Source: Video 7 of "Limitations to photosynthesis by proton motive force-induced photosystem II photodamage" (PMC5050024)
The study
The authors made Arabidopsis thaliana lines, called minira, in which a knockout of the chloroplast ATP synthase γ-subunit ATPC1 is complemented with mutated versions of it, to change how protons leave the thylakoid lumen. They compare photosynthesis in these lines with wild type (Ws-2).

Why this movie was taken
It is part of a three-day whole-plant chlorophyll fluorescence imaging screen. Day one is constant 100 µmol photons m−2 s−1 white light for a 16 h photoperiod, like the growth chamber; days two and three use changing light. Plants are about three weeks old. Sixteen labelled plants are shown in a 4 × 4 grid: Ws-2 at top left, then 15 minira lines (first number, mutation; second, independent transformant). False colour gives calculated qI (photoinhibitory quenching, the part of quenching that remains after dark relaxation), from magenta (high) to blue (low). Frames are about hourly; the printed clock runs from 06:59 to 21:59. No scale bar.

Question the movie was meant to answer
Under constant light, how does qI compare between wild type and the mutant lines, and does it change over the day?

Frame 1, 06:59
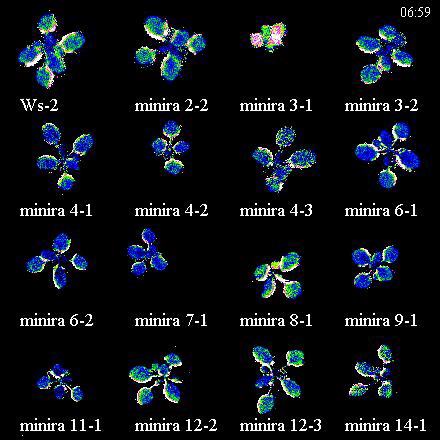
In each leaf's chloroplasts, photosystem II (PSII) splits water and electron transport moves protons into the thylakoid lumen. The resulting proton motive force, a pH difference plus an electric field, drives ATP synthase. Its γ-subunit couples proton flow to catalysis and carries the redox switch, so minira mutations in it could alter proton efflux. If efflux slows, the lumen should acidify and trigger the fast, reversible quenching called qE. From other work, a strong field can also promote charge recombination in PSII [PMC8644300], forming singlet oxygen that damages the D1 protein. qI rises when damage outpaces D1 repair, though slow zeaxanthin-dependent quenching or chloroplast movement can contribute. The day tests whether steady, modest light is enough to tip that balance.

At this first time point, most rosettes hold little sustained quenching: blades of 6-1, 7-1 and 9-1 are near the bottom of the scale, while Ws-2, 2-2 and 12-2 are low to intermediate and patchy. Minira 3-1 stands apart, a tiny rosette with about half of its tissue at or above the top of the scale, and companion images of the same plant show a low PSII yield. If qI is measured against the plant's own dark-adapted maximum, as is usual [PMC5853797], this quenching probably arose in the light rather than being carried over. Its sibling 3-2 is larger and low, so the mutation alone does not set the phenotype; transgene expression may differ. Minira 8-1 is mildly raised, especially in a young central leaf. High values along leaf rims probably reflect leaf movement between exposures, so the blades are the safer guide.

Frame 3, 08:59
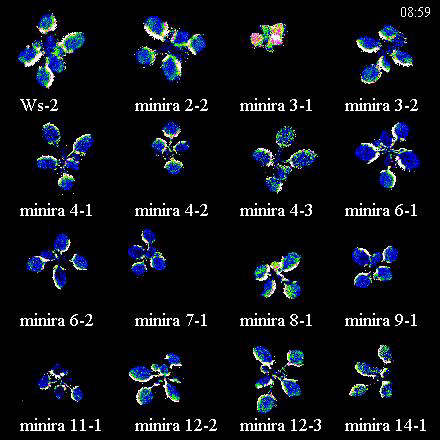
Sustained quenching is relaxing in most plants rather than building up, so PSII repair is probably keeping pace with any damage under this steady, modest light. qI slips down in many leaf blades: the patchy intermediate values in Ws-2, 2-2 and 12-2 give way to lower ones by 08:59, most clearly in 12-2, while 6-1, 7-1 and 9-1 stay near the bottom. This could reflect slow quenching relaxing or chloroplasts moving, and changing leaf position could also shift calculated qI, so it need not mean net PSII repair. The rims thicken on one side of several blades, which fits leaves moving away from their reference position.

Minira 3-1 is still far above its neighbours, but it is easing too: one leaf goes from almost entirely at the top of the scale to about half, while another stays saturated. At least part of its quenching is therefore reversible in the light. The young central leaf of 8-1 rises at 07:59 and is still raised at 08:59, while two of its expanded leaves begin to fall.

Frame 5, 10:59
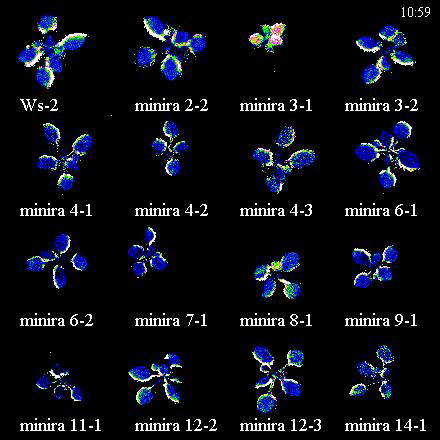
Sustained quenching keeps easing rather than accumulating in most rosettes, so PSII damage does not appear to be outrunning repair about five hours into the light, if lights came on near 06:00. The step is modest but continues the earlier decline through 09:59: blades of Ws-2 and 4-3 lose more of their intermediate patches. Because wild type does this too, the drift does not depend on altered ATP synthase. D1 replacement or slow zeaxanthin loss could contribute, though qI cannot separate them.

Minira 8-1 now shows its contrast more clearly: its expanded leaves fall, one nearly to the bottom of the scale, while the young central leaf remains raised. Immature thylakoids there may have less repair capacity or be more sensitive to the mutation, but that is a guess. Minira 3-1 is still highest but eases unevenly: one leaf has left the top of the scale over most of its blade, while a neighbouring leaf stays saturated.

Blades in Ws-2 and 7-1 look narrower here, yet companion PSII-yield images at the same hour show them at full width. The missing strips are therefore tissue whose qI has reached zero or that has shifted off its reference position, and the bright margins do not indicate new photodamage.

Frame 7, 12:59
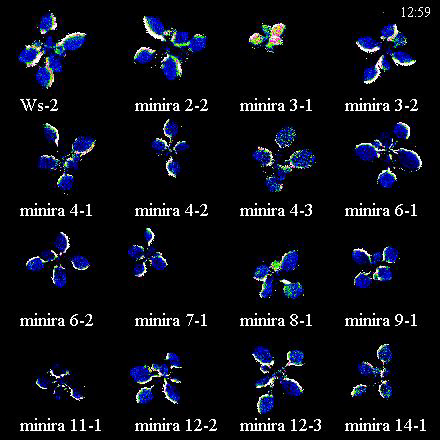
Most plants have settled at a low level of sustained quenching: PSII damage and repair look balanced at this light, and the morning decline is levelling off in wild type. Blades of Ws-2, 2-2 and 12-3 become only slightly lower and more even, and 4-3 is down to scattered specks over a low blade. Those specks probably owe much to weak fluorescence, since the same plant is speckled in companion PSII-yield images.

Minira 8-1 is still recovering, leaf by leaf. Its young central leaf eases slightly by 12:59 and one expanded leaf drops close to the bottom of the scale, but another stays intermediate over part of its blade. At least part of its quenching is therefore reversible in the light, through D1 repair or slow zeaxanthin loss. Minira 3-1 still has the highest qI, although its leaves continue to ease at different rates.

In 11-1 the blades are reduced to slivers, but the leaves keep their full outline in the PSII-yield images, so they have not folded out of view. Their qI has fallen to zero or below over most of the blade, through relaxation or a small shift from the reference position.

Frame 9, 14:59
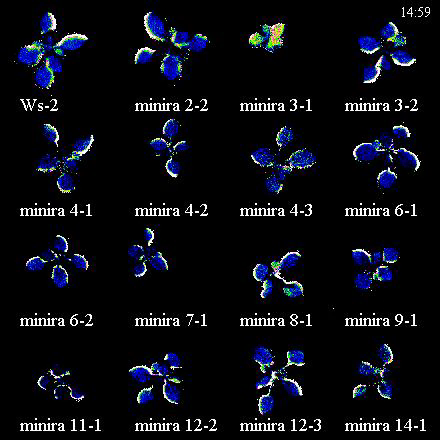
Sustained quenching stays low in most plants about nine hours into the light, as expected if PSII repair still matches damage: blades of Ws-2, 6-1 and 9-1 stay near the bottom of the scale, and much of 6-1 has reached zero. Wild type and most mutants therefore share low sustained quenching, so altered ATP synthase alone does not appear enough to cause net photoinhibition at this light.

Minira 3-1 remains the exception but keeps easing: by 14:59 less than a tenth of its tissue is at the top of the scale, against about half at 06:59, and the last saturated leaf falls sharply at 13:59. Much of its quenching is therefore reversible in the light, through D1 replacement or slow zeaxanthin loss, though leaf movement in so small a rosette could exaggerate it.

In 8-1, the young central leaf eases only slowly and is still raised at 13:59 and 14:59. One expanded leaf stays intermediate over part of its blade while the rest is low, so quenching varies even within a leaf. A bright line along its petiole probably marks leaf movement. A small leaf of 3-2 goes the other way, reaching intermediate qI at 13:59 and holding it; its PSII yield does not visibly drop, so growth or overlap with its neighbours is as likely as damage.

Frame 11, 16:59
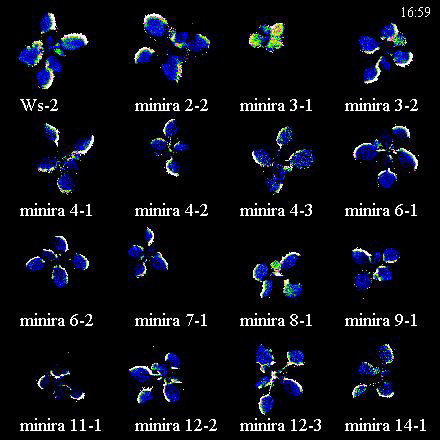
Sustained quenching is steady and low in most plants about eleven hours into the light, so the long photoperiod is not visibly adding photodamage: the blade interiors of Ws-2, 2-2, 6-1 and 9-1 stay near the bottom of the scale, and the interior of 4-3 is just as low apart from isolated specks.

What changes most is leaf position. In one Ws-2 leaf the high rim switches from the outer edge at 15:59 to the inner edge at 16:59, while the blade stays low; photodamage would be unlikely to swap sides in an hour. The leaf is probably moving, perhaps under circadian control.

Minira 3-1, still the highest, drops a further step by 16:59 as one leaf goes from high to intermediate, continuing its gradual easing; another leaf stays high. Its visible outline also changes, so some of the step could be leaf movement. In 8-1 the young central leaf eases but stays above the others. One expanded leaf's intermediate patch changes place as the leaf shifts, so the within-leaf variation may partly reflect movement.

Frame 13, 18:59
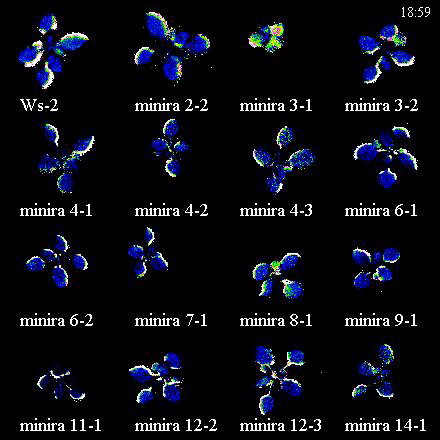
About thirteen hours into the light, sustained quenching is still low in wild type and most mutants, consistent with PSII repair matching damage. Blade interiors of Ws-2, 2-2, 6-1 and 9-1 stay near the bottom of the scale, and 4-3 shows only scattered specks. Prolonged exposure at this intensity is therefore not producing a delayed build-up.

Minira 3-1 stops easing: it holds at intermediate values, well below where it began the day but still far above its neighbours, and one leaf regains a very high patch at 18:59. A part of its quenching that relaxes in the light thus seems to sit on top of a part that persists. In 8-1, the young central leaf stays raised, while the expanded leaf's intermediate patch remains in the half nearer the rosette centre, with little change in extent.

Leaves keep repositioning. One Ws-2 leaf's high rim moves to its lower outer margin while its interior stays low. One 9-1 blade appears cut short, but it keeps its full round outline in companion PSII-yield images, so the missing part is tissue at or below zero qI, or shifted off its reference, rather than a leaf tilted out of view.

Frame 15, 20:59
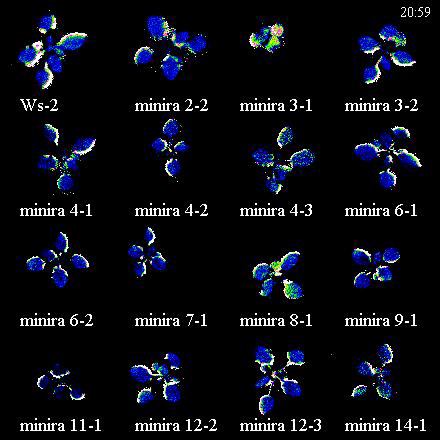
Sustained quenching remains low in wild type and most mutants about fifteen hours into the light, with blade interiors of Ws-2, 2-2, 6-1 and 9-1 staying near the bottom of the scale. PSII repair therefore probably still balances damage. In 2-2, the high outer rims of two leaves fade by 19:59 and stay faint while the blades remain low, as expected if those leaves shifted position rather than repaired local damage.

Minira 8-1 is the clearest exception to this steadiness. Intermediate quenching begins to spread across one expanded leaf at 19:59 and covers more of it by 20:59, and a neighbouring leaf rises slightly. Its fast quenching rises in the same leaf while its PSII yield holds steady in companion images, so the change is real quenching or altered light capture, without a visible loss of efficiency. Slow zeaxanthin-dependent quenching or D1 damage outpacing repair could cause the rise, but a change in leaf angle remains possible.

Minira 3-1 changes unevenly: one leaf keeps a very high patch, fainter at 19:59 and large again by 20:59, while nearby tissue stays intermediate. Its quenching shows neither uniform recovery nor uniform worsening, although leaf overlap and movement blur the comparison.

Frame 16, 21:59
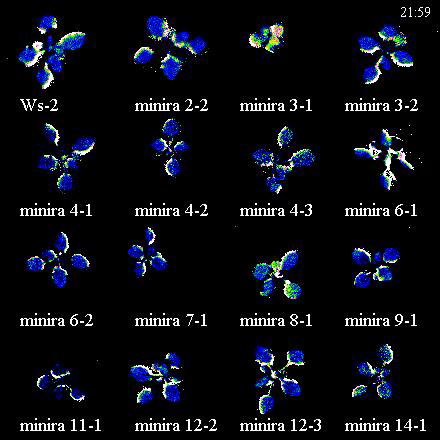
Sustained quenching ends the photoperiod low in wild type and most mutants: blade interiors of Ws-2, 2-2, 6-2 and 9-1 remain near the bottom of the scale. A day of steady, modest light has therefore brought no general photoinhibition, even with altered ATP synthase. Several lines, such as 6-2, 7-1, 12-2 and 14-1, are nevertheless slightly above their afternoon low, which could be a small evening rise or leaves returning toward their dawn position.

Minira 6-1 looks dramatically different, but it moved rather than suffered damage. Within an hour all its main blades become narrow remnants with bright bands along their edges and petioles; companion PSII-yield images at the same hour show full-sized blades, shifted and rearranged, with unchanged yield. A displaced plant compared with an earlier reference exposure gives this pattern, so its qI is no longer reliable.

Minira 8-1 continues its late rise: one expanded leaf climbs back nearly to its early-morning level and the opposite leaf keeps scattered intermediate values, making leaf angle alone less likely. Slow zeaxanthin-dependent quenching or lagging D1 repair could explain it. Minira 3-1 is still the highest, a little up from its evening low but clearly below where it began, unlike low 3-2.

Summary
In chloroplasts, PSII-driven electron transport loads protons into the thylakoid lumen, and ATP synthase lets them out. If mutated γ-subunits slow that efflux, the larger proton motive force could promote PSII damage; qI rises when damage outruns D1 repair, though slow zeaxanthin loss or chloroplast movement can also shift it. At 06:59, about an hour into the light, many blades, including those of Ws-2, 2-2 and 12-2, held patchy low-to-intermediate qI. It eased by 10:59 and levelled off around 12:59 in Ws-2, a few hours later in some mutants, then stayed low in most plants to 21:59 with at most a slight evening rise, so PSII repair probably matched damage. Minira 3-1 was highest all day but eased steadily: about half its tissue was at the top of the scale at 06:59 and less than a tenth by 14:59; it levelled off from 16:59 and crept up at the end. Minira 8-1 fell through the morning, kept a raised young leaf, and rose again in expanded leaves from 19:59. Leaves moved throughout, giving high rims that probably do not report photodamage. Blades that seem to shrink, as in 11-1 and 7-1, keep full outlines in companion PSII-yield images; their qI reached zero or lost its reference. 6-1 was displaced at 21:59.

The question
The movie answers this partly. Under constant light, most minira lines resemble Ws-2: low qI that declines in the morning, then stays roughly steady (14:59, 18:59, 21:59). In Ws-2 the intermediate share of blade tissue falls from about a third to about a tenth. Minira 3-1 is clearly higher in every frame, though it declines too; 8-1 is moderately higher in some leaves, with a late rise. 4-3 and 14-1 look speckled, probably because their fluorescence is weak; 4-3 interiors are no higher than wild type by afternoon. No general photoinhibition builds up. The same display shows clear midday rises, Ws-2 included, under the changing light of day two, so a large build-up would have been seen. Small differences remain uncertain because each transformant is one plant, the scale carries no numbers and stops at zero, and leaf movement distorts calculated qI. Nor does qI measure proton efflux.

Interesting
1. Wild type and mutants share a morning fall in qI (fairly sure). Quenching carried over from the night is unlikely, because day two starts near zero; quenching set up in the first hour of light may be relaxing, or chloroplasts moving. Zeaxanthin assays, *npq1* and *phot2* mutants, and dark-adapted Fv/Fm before and after lights-on could separate these.

2. Minira 8-1's expanded leaves fall, then rise late together with fast quenching while PSII yield stays flat; its young leaf stays raised. A small leaf in 3-2 also gains qI from 13:59 and keeps it. Repair capacity may vary with leaf age and time of day (moderately sure of the pattern in 8-1, less in 3-2, where growth or overlap could contribute). Replicate plants, flattened leaves, and D1 turnover with and without lincomycin would test this.

3. Minira 3-1 is tiny with high qI and low PSII yield, whereas 3-2 is larger and low (very sure of the contrast, unsure why). Its qI is near the bottom in dim light at the start of day two, so much of it is reversible rather than a fixed PSII lesion. Transgene expression or insertion site may differ, or 3-1 may simply be unhealthy. ATPC1 immunoblots, electrochromic-shift measurements of proton conductivity, and further 3-series transformants would help.

